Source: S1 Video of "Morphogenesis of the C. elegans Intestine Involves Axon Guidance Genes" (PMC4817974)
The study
All intestinal cells descend from one blastomere, E. The authors use confocal imaging of cell outlines, 3D reconstruction, mutants and cell ablations to study how these descendants build an epithelial tube.

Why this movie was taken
It is the reference reconstruction of normal development, from the stage with 8 E descendants (E8) to that with 20 (E20). It is a graphic model, not raw fluorescence: cell contours of one wild-type embryo carrying membrane reporters were traced from confocal stacks (49 slices, 0.5 µm apart) taken every 8 min. Only the intestinal primordium is shown. Top: dorsal surface; bottom: left surface, dorsal up; anterior is to the left at the start. Colours identify cells and are not signal levels: each future intestinal ring has its own hue, with right (R) and left (L) cells in different saturations. Labels such as 2/5L name the parent of cells 2L and 5L. The printed clock is in minutes (169 to 441); no scale bar.

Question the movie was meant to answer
How do the shapes, positions and contacts of individual intestinal cells, and the overall shape of the primordium, change over this period?

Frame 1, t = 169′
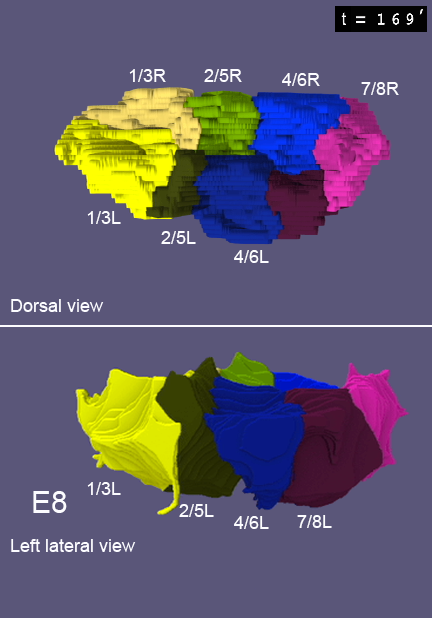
The *C. elegans* intestine is a clonal organ: every cell descends from blastomere E. From other work, the E daughters lead gastrulation into the embryo, and their descendants then polarise, turn apical surfaces toward a shared midline and open a lumen there. The mature tube has nine rings, four cells in the first and two in each of the others. This reconstruction probes how individual cells change shape and partners to get there, but it shows no polarity proteins, forces or neighbouring tissues.

At E8, the primordium is a short, compact mass of four left-right pairs, in the order 1/3, 2/5, 4/6, 7/8. The pairs are staggered rather than matched: 1/3L occupies the anterior tip, while 7/8R reaches across the midline to cap the posterior end. The names already imply rearrangement, because cell 2 must come to lie between the daughters of 1/3, and cell 5 between those of 4/6.

The cells are irregular and not yet uniformly columnar. 1/3L extends a thin process ventrally over 2/5L, and 4/6L tapers to a ragged ventral end; the fine terraces are slice contours, not ruffles. These extensions could be active protrusions or membrane stretched between neighbours, which one time point cannot decide.

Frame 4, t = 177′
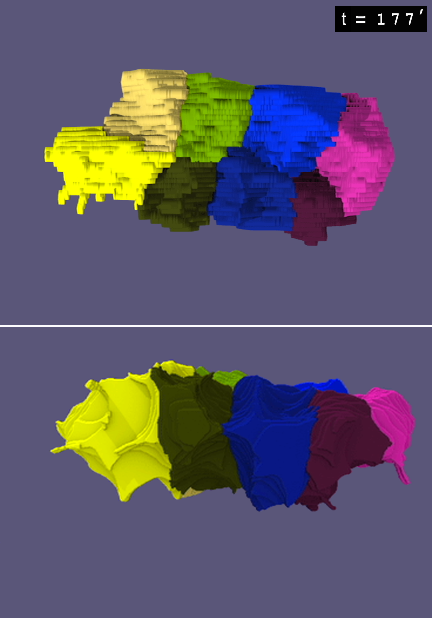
The eight E descendants are coming into better left-right register without dividing, so this is remodelling of shape and contact. 2/5L and 2/5R now meet broadly across the dorsal midline, where 2/5R previously lay largely opposite 4/6L. 2/5L also exposes a broad left face as 1/3L withdraws from over it. The front stays staggered, with 1/3L still ahead of a shortened, laterally extended 1/3R. Facing partners would help the cells build a shared midline apical surface later, though polarity is not visible here. The primordium looks slightly longer, which a small change in embryo tilt could also produce.

The long ventral process of 1/3L is gone within 8 minutes, so it was transient. 1/3L's outer face now has smooth hollows separated by ridges and short spikes, as if rounded, untraced neighbours were pressing into it. That favours passive moulding for at least some extensions, although active protrusion remains possible, including for the new posterior-ventral process on 7/8R.

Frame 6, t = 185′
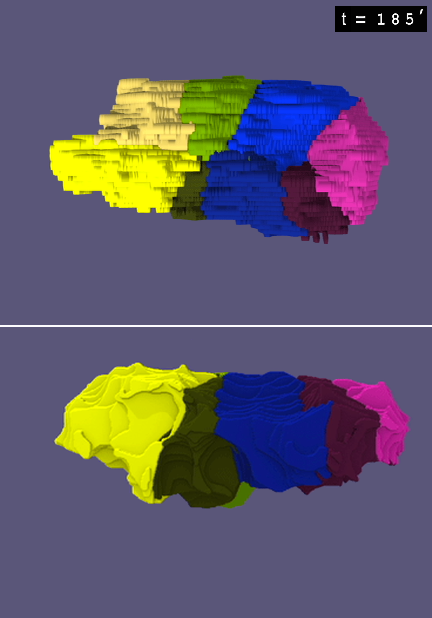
The dorsal register is being reworked, still without division: 2/5L is losing dorsal surface while its body shifts ventrally. In dorsal view it has shrunk to a narrow wedge, and from the left it is a thin dorsal neck above a broad, rounded ventral bulge. 1/3L has spread backward over it to touch 2/5R, and 4/6L closes in from behind. The broad dorsal meeting of 2/5L and 2/5R noted at 177′ was therefore short-lived, although they may still touch deeper down. Slight roll of the embryo could contribute, but would not easily narrow 2/5L while leaving 4/6L broad.

The ventral shift may help prepare 2/5L for later intercalation between the 1/3 daughters, but that is a guess. Nor can the model say whether 1/3L pushes or simply fills space 2/5L vacates.

At the rear, 7/8R extends forward over 7/8L dorsally. Its ventral process is gone, as are most of 1/3L's spikes, so these too were transient.

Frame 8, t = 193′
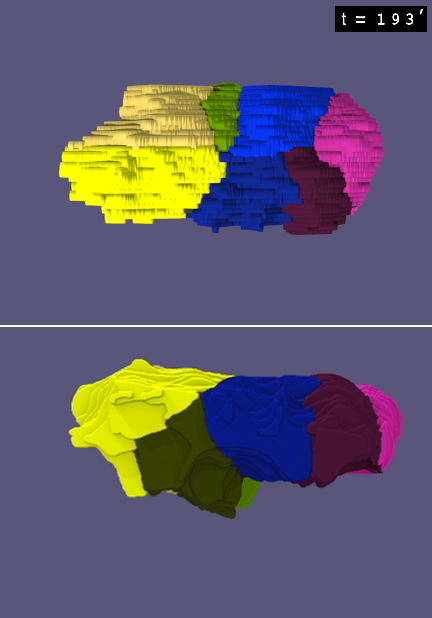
The 2/5 pair is sinking ventrally as a pair, so the shift that began in 2/5L now looks like a programmed rearrangement rather than one cell's fluctuation. 2/5L has all but left the dorsal surface, keeping only a sliver at its lateral edge, and 1/3L now meets 4/6L directly where 2/5L's dorsal neck had been. From the left, 2/5L still has a broad flank and bulges further ventrally and backward beneath 4/6L. 2/5R follows more slowly: its dorsal face has roughly halved as 1/3R spreads back, and part of it shows below 4/6L. Embryo roll would not narrow both sides together.

From other work, the E16 primordium has dorsal and ventral tiers; this probably begins that layering, and places 2/5 below the 1/3–4/6 contact before any division. Who drives it remains unresolved.

1/3R also extends a tapered front along 1/3L, reducing the anterior stagger, while 7/8R retreats from over 7/8L. All eight cells remain undivided.

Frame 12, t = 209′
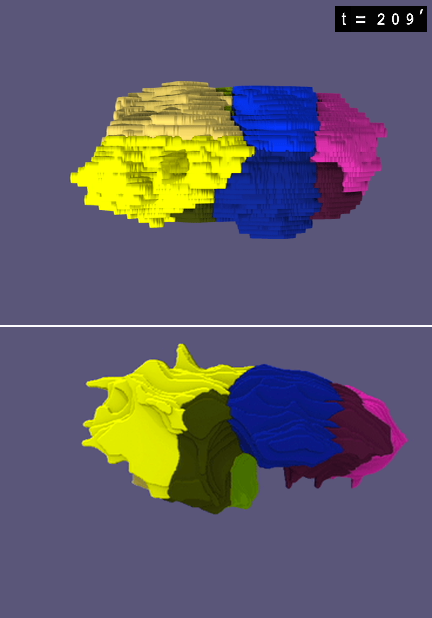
The right side has now completed what the left had nearly finished at 193′: 2/5R is reduced to a sliver at the lateral edge of the dorsal surface, and 1/3R meets 4/6R directly. Most of that loss came within the first 8 minutes. The 2/5 pair now lies ventrally, with 2/5R exposed behind 2/5L and a step up to 4/6, while 2/5L's flank bulges laterally below 1/3L. The lag between sides suggests that each 2/5 cell exchanges neighbours semi-independently; the driving force is still not visible.

Pairing also improves dorsally. 1/3R now runs almost the full length of 1/3L, and the 4/6 cells face each other with nearly matched borders. The rear remains unsettled: 7/8L loses more than half of its dorsal face as 4/6L extends back over that surface and the front of 7/8R crosses the midline to border 4/6L, ending 7/8L's contact with 4/6R. 7/8R itself does not enlarge, so it is shifting rather than spreading.

Spikes on 1/3L change within 8 minutes and stand between smooth hollows, consistent with membrane drawn out between untraced neighbours, though active protrusion is not excluded. No cell has divided.

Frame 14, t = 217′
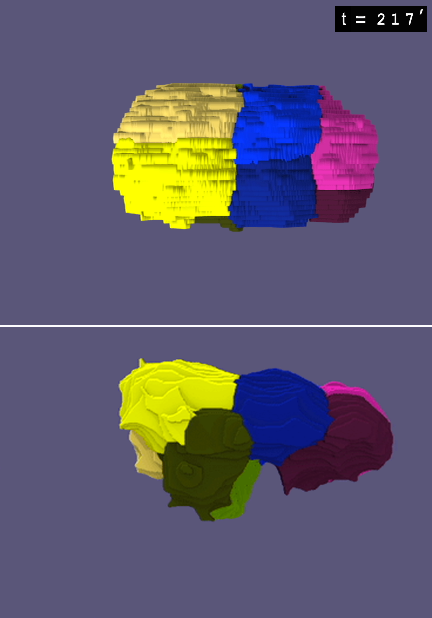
The E8 cells are pulling in their processes together and becoming smoother and more compact, probably because they are rounding up for the next division. 1/3L has lost nearly all its spikes, the serrated 4/6L–7/8L border has smoothed, and the pointed rear of 7/8R is now blunt. As a result, the primordium is visibly shorter. Mitotic rounding would explain such a synchronous change, but the model shows no chromosomes or spindles. Altered pressure from untraced neighbours is an alternative. All eight cells remain undivided.

Layering also advances. 1/3L has withdrawn its ventral flank, exposing 1/3R below it, while 2/5L now sits partly beneath 1/3L rather than simply behind it, placing 2/5 closer to its future position between the 1/3 daughters. 7/8L extends forward beneath 4/6L, leaving a notch behind 2/5R.

Dorsally, the 1/3 fronts are finally level and meet 4/6 along a nearly straight transverse border. The posterior pair lags, with 7/8R still covering most of that surface.

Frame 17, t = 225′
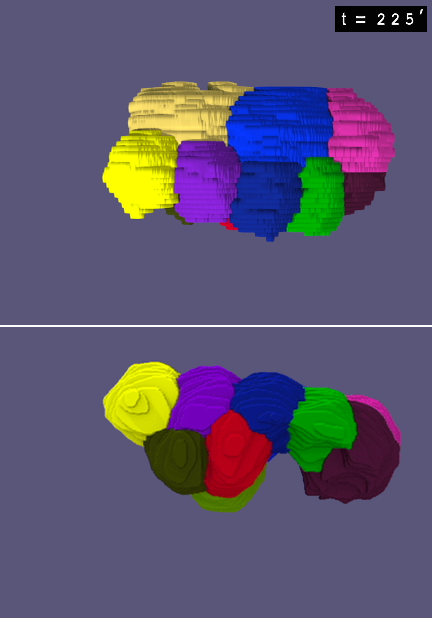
The left side has begun the E8-to-E16 division, which supports the mitotic rounding inferred at 217′. Within one 8-minute interval 1/3L has produced 1L and 3L, 2/5L has produced 2L and 5L, and 4/6L has produced 4L and 6L, each pair as rounded anterior and posterior daughters. Spindles must have lain roughly along the long axis, and the left row and the whole primordium have lengthened. 1L now lies ahead of 1/3R, so the level front did not last.

1/3R and 4/6R are still drawn as single cells, though an indentation in 1/3R's lateral margin may be a nascent furrow. Any lag is probably short: in the study's right-side confocal movie on the same clock, the daughters of 1/3R, 2/5R and 4/6R are already separately labelled at 225′, with 7/8R still single. 7/8L and 7/8R are undivided here too, so the posterior pair divides last.

The earlier ventral shift now pays off: 2L sits beneath the 1L–3L border, forming a ventral tier with 5L, although both still have to move up between their future neighbours. 5L lies under 3L–4L, so it must also shift backward to reach the 4L–6L border.

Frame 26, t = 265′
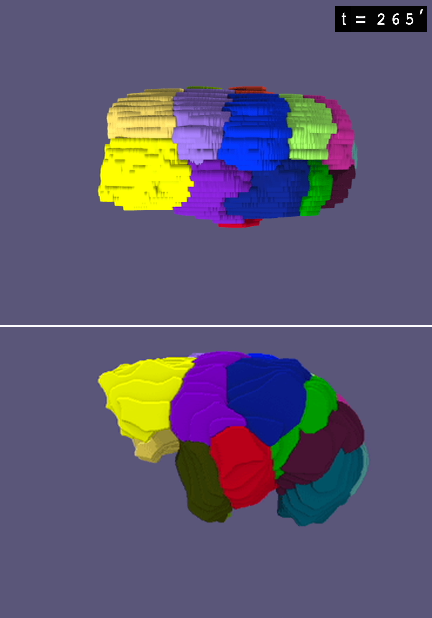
The primordium completed E16 within the first 8 minutes, as 1/3R, 4/6R and both 7/8 cells divided, and has since remodelled 16 cells without further division. The cells lose their mitotic roundness and pack along broader contacts. Dorsally, pairs 1, 3, 4 and 6 face each other across a fairly continuous midline, while 2 and 5 lie ventrally. In other work, E16 has ten dorsal and six ventral cells, which polarise toward this midline soon after birth [PMC8245128]; the model cannot show polarity.

The organ also becomes shorter and more arched. Pair 8 lies ventral to pair 7 at the curled rear, completing the ventral six, and the 5L–8L gap narrows. Tissue bending or outside pressure could do this, and embryo tilt may exaggerate it.

2L does not rise yet: it elongates ventrally and now sits under 3L, with its left-side contact with 1L lost between 257′ and 265′. 5L, by contrast, touches a narrow ventral strip of 6L. 4L and 7L have squeezed 6L's flank, so intercalation looks closer at 4–6 than at 1–3.

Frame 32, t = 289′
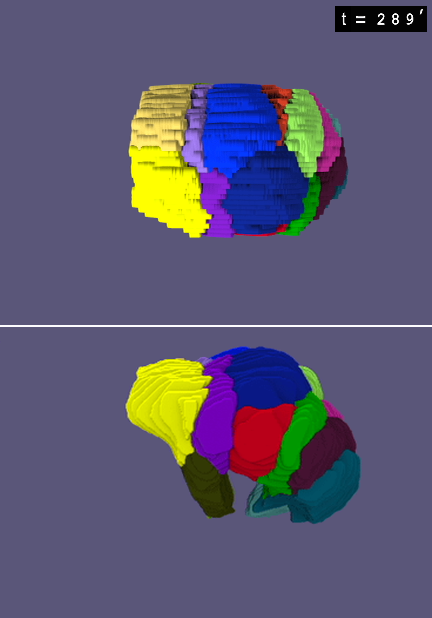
The ventral cells are now intercalating into the dorsal tier, with 5 ahead of 2. 5R emerges dorsally between 4R and 6R, from a sliver at 273′ to a wedge reaching almost to the midline at 289′, so those neighbours are nearly separated on this surface. 5L rises between 4L and 6L on the flank, but dorsally only its lateral edge shows.

2L follows, regaining contact with 1L and separating from 5L by 281′ as 3L extends ventrally between them. The contact lost at 265′ was therefore recovered. This neighbour exchange begins converting two tiers into a single file of left-right pairs. Adhesion changes or contractile junctions could drive it; neither is visible.

Cells 3 and 6L become narrow and tall as room is made, and the primordium shortens and widens. Intercalation alone should lengthen it, so compaction or outside pressure may dominate, with curling and tilt exaggerating the shortening. 1L's tapered front at 281′ retracts by 289′, another transient extension. No cell divides.

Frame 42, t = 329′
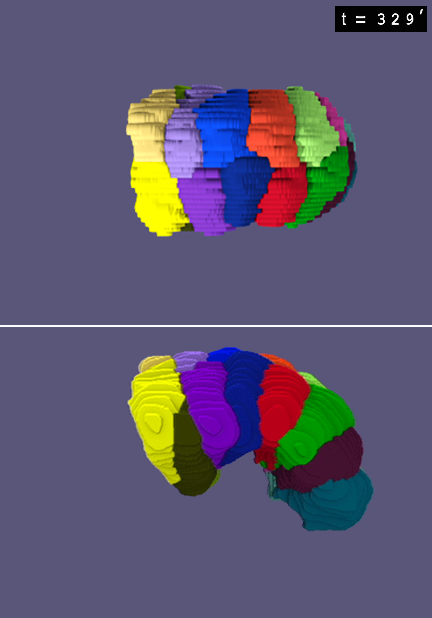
Intercalation is finished at 4-6 and now under way at 1-3, so the two tiers are becoming one file in a back-to-front order. 5L climbs from a lateral edge at 289′ to meet 5R across the dorsal midline by 313′, separating 4 from 6 on both sides. 4L gives up much of its broad dorsal face, mainly between 305′ and 313′, and extends ventrally into a tall column. The whole 4L-5L-6L set is rearranging, then, and the model cannot tell active climbing by 5 from squeezing by its neighbours.

After about 313′, 2L shortens ventrally and by 329′ wedges partway up between 1L and 3L, which still touch dorsally. 2R also appears at the lateral edge between 1R and 3R. 1L extends ventrally ahead of 2L.

The file is only slightly longer dorsally, probably because cells gain height and the organ stays arched. Narrowing toward the midline may come from polarisation, invisible here. All 16 cells remain undivided.

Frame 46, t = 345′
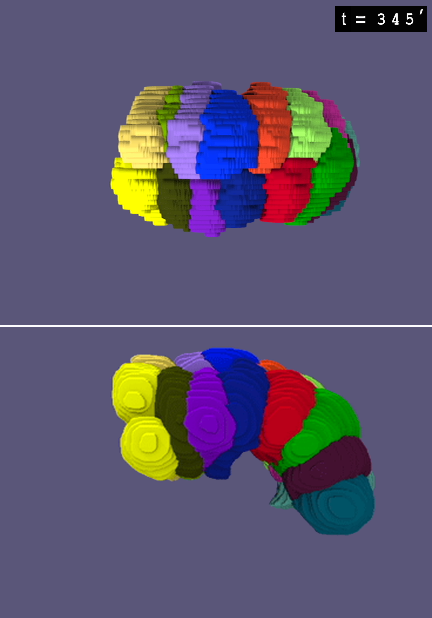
Intercalation at 1-3 finishes on the left, and 1L then divides, beginning the E16-to-E20 step. By 337′ 2L has risen from its partial wedge to the dorsal midline, fully separating 1L from 3L on these surfaces and forming a tall column, while 3L's dorsal face narrows sharply. 2R lags, widening from a lateral sliver into a wedge that nearly separates 1R from 3R by 345′. Here the left leads, whereas 5R led dorsally at 4-6, so again the sides seem to exchange neighbours semi-independently. The dorsal file lengthens slightly, as intercalation predicts.

Between 337′ and 345′ 1L becomes two rounded cells, one above the other. The earlier left-side divisions ran along the long axis and supplied cells for successive rings; this dorsoventral one instead adds cells within the first ring, which matures with four. 1R is partly hidden here, but the study's anterior view of the reconstruction shows it still single at 345′, so the left leads in division as well. 8L is smoother and rounder, perhaps preparing to divide, but remains single.

That anterior view also shows ring 3 beginning to twist, its left-right axis tilting by up to about 30°, right cell upward, before ring 2 has closed. In these two views the tilt is still hard to see.

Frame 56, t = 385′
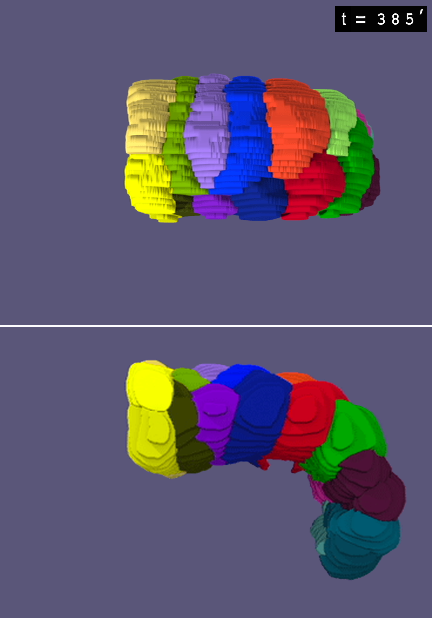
The intestine completes its visible intercalation and reaches E20, while the twist of its anterior rings becomes obvious. 2R, still a wedge at 345′, meets 2L across the dorsal midline by 361′, so pairs 1 to 6 form a single dorsal file. Between 353′ and 361′ the cell called 8L divides along the curved axis; it was therefore the parent of 8L and 9L, supplying the ninth ring. The right side is largely hidden here, but the study's anterior view of the reconstruction shows 1R divided by 361′, at least 8 minutes after 1L, and 8R divided by 377′.

Right cells spread leftward over the dorsal surface, 3R and 4R starting before 2R has closed with 2L. 2L is only a lateral sliver by 369′, while ring 1 stays paired across the midline. In the anterior view, ring 2 turns by about 65° and ring 3 by about 40° between 353′ and 377′, clockwise, whereas ring 1 changes by less than 15°. Whole-embryo roll would turn all rings together, so this is differential rotation. In other work, these rings twist under LIN-12/Notch control; signalling is not visible here.

The 1L daughters flatten against each other into a blunt front. The anterior straightens as the rear hooks ventrally, lengthening the organ, probably with help from outside tissues.

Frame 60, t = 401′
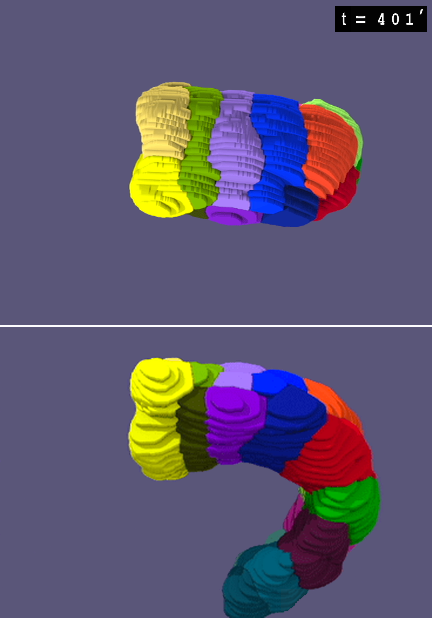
The anterior rings are still twisting while the rear swings ventrally and forward, turning the primordium from an L into a hook. 2R and 3R extend further over the dorsal side, and 3R's pointed left end broadens to confine 3L to the left flank. 5R also advances leftward, though bending contributes to its changing view. Ring 1 still keeps its left-right border near the midline, so the twist remains local rather than whole-body roll. It is not uniform: 4L regains some posterior dorsal surface by 401′.

Rings 6 and 7 become stacked along the descending limb, and rings 8-9 sweep forward beneath the anterior intestine. With no further division visible, this is reshaping of existing cells. In other work, epidermal contraction elongates the embryo as it folds within the eggshell; that probably carries the gut rear along, although these tissues are not shown. 5L's ventral spikes at 385′ vanish within 8 minutes, another transient shape. The organ's tip reaches the view's edge, so its full length cannot be judged.

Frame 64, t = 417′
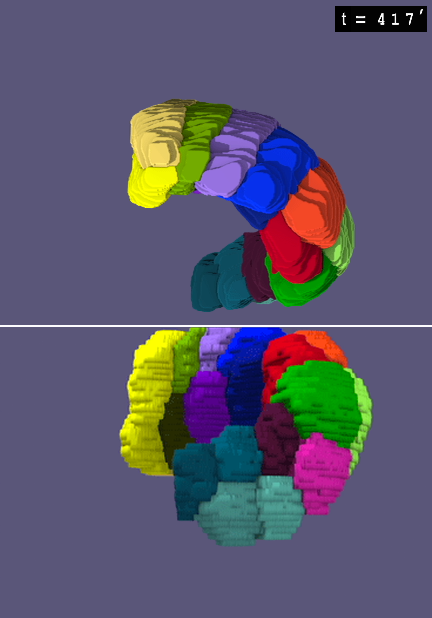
The anterior intestine keeps twisting up to 409′, as 2R and 4R spread further toward the left flank and 4L loses the dorsal surface it held at 401′. Rings 2 to 4 now have right cells dorsal and left cells below, while ring 1 still shows its left-right border.

The rear of the gut then swings from one side to the other. At 409′ cells 6R to 8R just emerge beyond the right edge of the anterior rings, but by 417′ rings 5 to 9 curve out to the left and double back beside and beneath the lower left flank of rings 2 and 3. Ring 1 still shows 1R beside 1L dorsally and rings 2 to 4 keep right above left, so the anterior gut has not simply been turned round: the organ has bent. The slice contours have moved to the other panel, so the embryo has also rolled relative to the microscope. Flexing and rolling of the body inside its eggshell would explain both changes, though muscle and epidermis are not shown.

The twist persists through this bend. The tail now faces the left-side viewer and exposes 8R and 9R beside 8L and 9L, so rings 8 and 9 are clearly paired. Continued folding probably reflects body elongation within the shell.

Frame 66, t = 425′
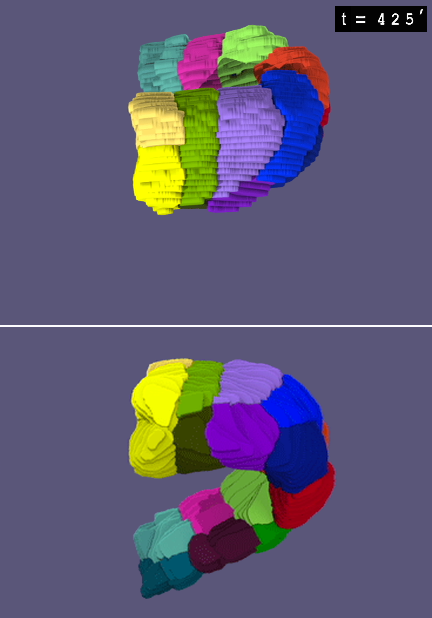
The embryo is probably rolling and flexing inside its eggshell, swinging the rear of the gut from one side of the anterior rings to the other. Rings 1 to 4 face much the same way as at 417′, with 1R and 1L side by side and 2R to 4R dorsal to their left partners. The posterior limb, however, has moved from their left-ventral to their right-ventral side, so the leftward bend lasted less than two sampling intervals. The slice steps have switched panels again, so the embryo also turned relative to the microscope.

Right cells of rings 6 to 9 now face the anterior limb, with left cells outside, so the rear has rolled about its own axis too. This flexible, body-driven torsion is distinct from the stable twist of rings 2 to 4. In other work, muscle activity begins after the 1.7- to 1.8-fold stage and brings bending, rotation and torsion [PMC11189629]; that is a plausible driver, although muscle is not shown. The rear tip now reaches below ring 1, consistent with continued elongation, and no new division is evident.

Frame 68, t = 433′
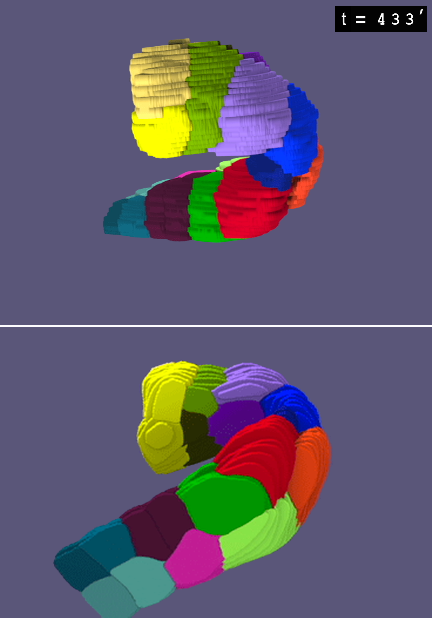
The rear of the gut has swung back from the right-ventral to the left-ventral side of the anterior rings, the side it occupied at 417′. The posterior limb has also rolled again: 5L to 9L, on the outside of the fold at 425′, now face the anterior limb, with their right partners outside. This reversal within 8 minutes supports body flexing and rolling, probably driven by muscle twitches, over steady gut-driven rotation, although sampling this sparse cannot capture individual movements.

The twist of rings 2 to 4 persists meanwhile, with 2R and 3R still dorsal to their left partners. The torsion is absorbed around rings 4 and 5, where 5L sweeps across the flank of 4L and 5R moves to the outer bend. The file stays continuous, so adhesion evidently withstands this strain.

The tail end now projects beyond ring 1, consistent with elongation, though unfolding contributes. Its flattened faces may reflect pressure from the shell or the limit of the imaged stack. No new division is clear.

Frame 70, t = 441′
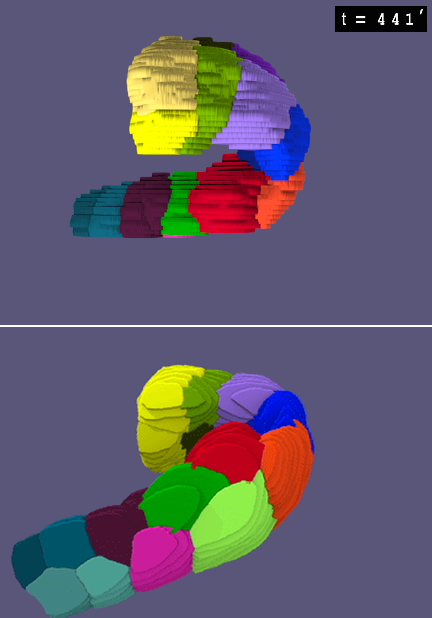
The anterior rings appear to be turned a little further as the gut continues to fold. 2R reaches farther down the left flank below 1L's upper daughter, while 2L is more exposed along the opposite, right edge; 3L also shows more along that edge. Ring 1 keeps nearly the same left-right border, so simple roll does not readily explain this, and rings 2 and 3 seem momentarily past the right-above-left arrangement. The extra turn may not last: in the study's model of a newly hatched larva, rings 2 to 4 lie with right cells dorsal and left cells ventral, while rings 6 to 9 lie the other way up. Body-driven torsion is therefore as likely as further gut-driven twist, and one last sample cannot separate them.

The posterior limb stays on the left-ventral side, so the swings pause or return between samples. Its tip now projects well beyond ring 1, and 5L slides across rings 2 and 3, hiding much of 3L. Body elongation probably carries the gut, with unfolding contributing. 6R broadens and 6L narrows on the exposed face, largely through rolling. No new division is evident, and the cells remain in ring order; polarity and lumen are invisible here.

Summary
The E descendants build the gut by combining oriented division, neighbour exchange, twisting and bending. From 169′ to 217′, eight staggered cells remodelled as 2/5L, then 2/5R, sank ventrally and 1/3 met 4/6 above them. At 225′ the left 1/3, 2/5 and 4/6 cells had divided along the long axis, and by 233′ the primordium had 16 cells in two tiers. Cells 5 then intercalated between 4 and 6, meeting dorsally by 313′. Cells 2 followed between 1 and 3, the left by 337′ and the right by 361′, leaving a single file of left-right pairs. 1L divided dorsoventrally by 345′ and 8L along the curved axis by 361′, supplying extra cells to ring 1 and a ninth ring; the study's anterior view shows 1R divided by 361′ and 8R by 377′. Rings 2 to 4 twisted, right cells moving over left. Ring 3 began to tilt before ring 2 closed, and rings 2 and 3 turned most between 353′ and 377′ while ring 1 hardly turned. The rear folded beneath the front and swung from side to side between 409′ and 433′, probably with body movement. Polarity, forces and surrounding tissues were not shown.

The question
The movie answers the descriptive question clearly for exposed surfaces, but only partly for hidden contacts and right-side divisions, which need the study's other views. Irregular cells with transient processes (169′, 209′) became smoother, and several became tall and narrow. Contacts were exchanged twice: 1/3 met 4/6 as 2/5 sank (193′ to 209′), then 5 and 2 separated their dorsal neighbours (289′ to 361′). The primordium changed from a compact mass to a short arch (265′ to 289′), a hook (401′) and a folded, twisted file (441′). Changes of posture after 409′ make late twist hard to measure. One embryo cannot show variability, and the model does not show what drives these changes.

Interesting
First, the 2/5 pair sinks before dividing (177′ to 209′), so tier identity may be set in the mothers. I am confident of the movement but not of its cause. Ablating 1/3 or 4/6 would test whether neighbours push 2/5 down.

Second, left and right partners act at different times, and the leader changes: left for 2/5, for 2 and for the division of 1, right for 5 dorsally. Each side may proceed semi-independently. I am confident of the lag here, less so that it is general. Scoring many embryos, and ablating one side, would show whether the order is fixed and whether either side needs the other.

Third, spikes and processes on E8 cells change within 8 minutes and largely vanish by 217′, before division. They could be membrane moulded between neighbours, protrusions or tracing artefacts; I lean towards moulding, with low confidence. Imaging every few seconds with actin and neighbour membranes labelled would distinguish these.

